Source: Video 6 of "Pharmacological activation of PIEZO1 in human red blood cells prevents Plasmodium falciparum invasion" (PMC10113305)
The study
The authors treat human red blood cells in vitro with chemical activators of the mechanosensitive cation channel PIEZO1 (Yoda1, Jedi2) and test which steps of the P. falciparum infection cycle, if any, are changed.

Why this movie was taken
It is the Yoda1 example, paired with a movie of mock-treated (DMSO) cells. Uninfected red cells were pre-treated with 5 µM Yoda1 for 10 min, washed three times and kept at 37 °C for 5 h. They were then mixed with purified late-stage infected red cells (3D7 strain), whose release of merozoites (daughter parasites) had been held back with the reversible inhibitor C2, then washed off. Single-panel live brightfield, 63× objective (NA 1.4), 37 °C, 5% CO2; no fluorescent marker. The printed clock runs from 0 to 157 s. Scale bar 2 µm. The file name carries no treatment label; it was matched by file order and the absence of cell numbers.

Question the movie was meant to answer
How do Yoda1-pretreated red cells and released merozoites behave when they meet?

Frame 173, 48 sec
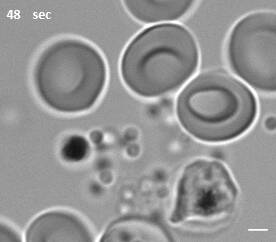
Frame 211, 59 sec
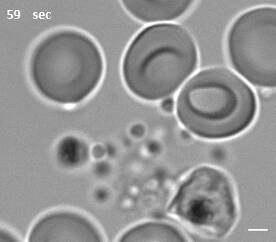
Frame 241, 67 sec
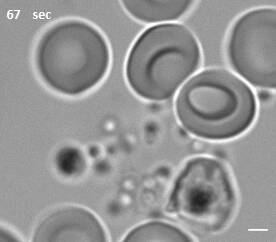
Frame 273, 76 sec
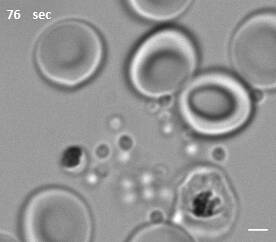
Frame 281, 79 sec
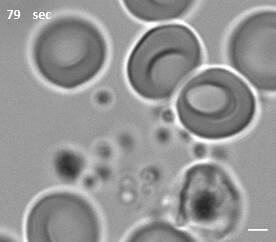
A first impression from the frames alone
One pretreated host is deformed at the same rim twice, about 60 s apart, recovers each time and is never entered. Seen: a merozoite sits in a deep inward fold at about 36-37 s, the rim is smooth by 39 s, a parasite is at this rim almost continuously, and the same sector dimples again at 96-98 s. No wrapping, entry or crenation follows. Known: merozoite-induced deformation normally comes shortly before junction formation, and invaded hosts often crenate afterwards. Inference: binding and the force-producing step work on this Yoda1-pretreated membrane, but the step from deformation to a stable junction or entry does not follow. One parasite retrying, or different parasites using one favourable patch, would both be unusual. A faint paler streak inside the same sector near 58 s might be a further weak event, at low confidence.

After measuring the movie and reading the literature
Red cell dented twice, recovers, is not entered
In one drug-pretreated red blood cell, the edge was dented deeply twice, about 60 seconds apart, with a malaria parasite at each dent; it sprang back both times with no visible entry, much as already reported for parasites whose invasion is blocked at a later step.

What cannot be tested comes first. This is one Yoda1-pretreated cell in one movie, with no motor, calcium or junction marker, so neither the cause of the folds nor a Yoda1 effect can be established.

What is seen is solid: two folds, one host, no visible entry after either. A merozoite sits in a notch from about 36.3 s and the rim is smooth at 38.5 s. At 96.2-97.9 s the same sector dimples again, with a dark body inside and the cup pushed aside, then recovers. Both stand well above noise in a rim kymograph, at 41.5 and 43.2 grey levels against a sigma of 4.6, and neither falls on a focus jump. The sites are about 2 µm apart. The host shows no crenation or internal parasite up to about 144 s, only some 46 s after the second fold, with none evident later in the refocused frames.

The proposed third event near 58 s is not a fold. It is as bright in the kymograph, but the frames show a body crossing the cell while the rim stays smooth.

A body stays on this rim for most of the interval, which favours one parasite trying twice (about 0.6). Against that, the track is lost twice at focus changes with a second merozoite 1-2 µm away, and two more bodies are near the second fold.

Failed attempts are the best explanation by analogy. Deformation without internalisation is a recognised class, deformation persists when AMA1-RON2 is blocked, and PCRCR-deficient merozoites make rounds of deformation in repeated attempts. Retrying is thus not unusual in kind, contrary to the first reader.

The one DMSO host inspected closely is also deformed more than once, at different places, but is invaded and crenates. The paper's plotted means, read by eye, give invasion per response of about 0.3 with Yoda1 and 0.4 with DMSO. The authors report fewer deformations and less attachment with Yoda1; a modest later block is neither shown nor excluded.

The paper counts responses as a class but, in the passages read, does not describe repeated folds. What is new is only the setting. Counting folds and dwell time per attached merozoite in both conditions, with a junction or calcium marker, would test the cause.

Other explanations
1. Two different merozoites, one per fold (about 0.3): for, two track gaps, a second merozoite within 1-2 µm at 262-283, other bodies near fold 2, sites about 2 µm apart; against, a body reappears at a similar rim position after each gap and sits at about 120°, the fold 2 site, at frame 340.
2. Tilt, overlap or focus artefact for fold 2 (about 0.05): for, extra bodies nearby and equal kymograph intensity for a true overlap; against, the cup is displaced, other edges keep focus, and the 52-58 s overlap looks different, a pale blob with an unbroken rim.
3. Passive, adhesion-driven wrapping rather than motor force (about 0.1; compatible with one or two parasites): for, untested; against, long quiet attachment, abrupt onset and quick recovery.
4. A Yoda1-specific block after deformation (about 0.15; compatible with 1 and with the best explanation): invasion per response is about 5/17 = 0.3 with Yoda1 and 20/50 = 0.4 with DMSO, ratios of plotted means read by eye, n = 3 experiments, no error estimate. This neither shows nor excludes a modest block.

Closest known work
Nearest: PMC9712106 (passages opened). Merozoites lacking PfRh5, PTRAMP or CSS, or nanobody-blocked, reach normal peak deformation, rebound to baseline and make rounds of deformation in repeated unsuccessful attempts, without invasion or echinocytosis. Left as new here: only the setting, one Yoda1-pretreated host with untreated parasites, and the roughly 60 s spacing.
PMC4344246 (passages opened): graded deformation; most non-invaders deform weakly or not at all, some strongly; AMA1-RON2 block leaves deformation intact; heparin-treated merozoites keep long contact. No PIEZO1 activator.
PMC7644091 (passages opened): deformation without internalisation as a failure class (Type C); deformation needs the motor; scored on echinocytosing cells, unlike this one.
PMC10721198 (abstract only): membrane tension and protection, theory.
PMC10113305 (source, passages opened): response classes only.

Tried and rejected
52-58 s event: as intense as the folds in the kymograph, rejected in the frames as a body crossing the cell. First kymograph: outline jumped to neighbours; redone. Streaks at 446-466: overlying body. Left host at 188-204: flattened edge with a bright body beside it, no deep fold in the frames sampled. Bottom edge-on cell, frames 1-172: changes shape under several merozoites while turning flat, cut by the frame edge; not scored, so it could hide further deformation. Centre host seen at intervals only, no fold noted. DMSO cell 2 and its infected neighbour: sampled at intervals, no clear deform-recover cycle seen. Not done: deformation rate per contact in the two movies; one field each, at different frame rates, would not give a usable comparison.

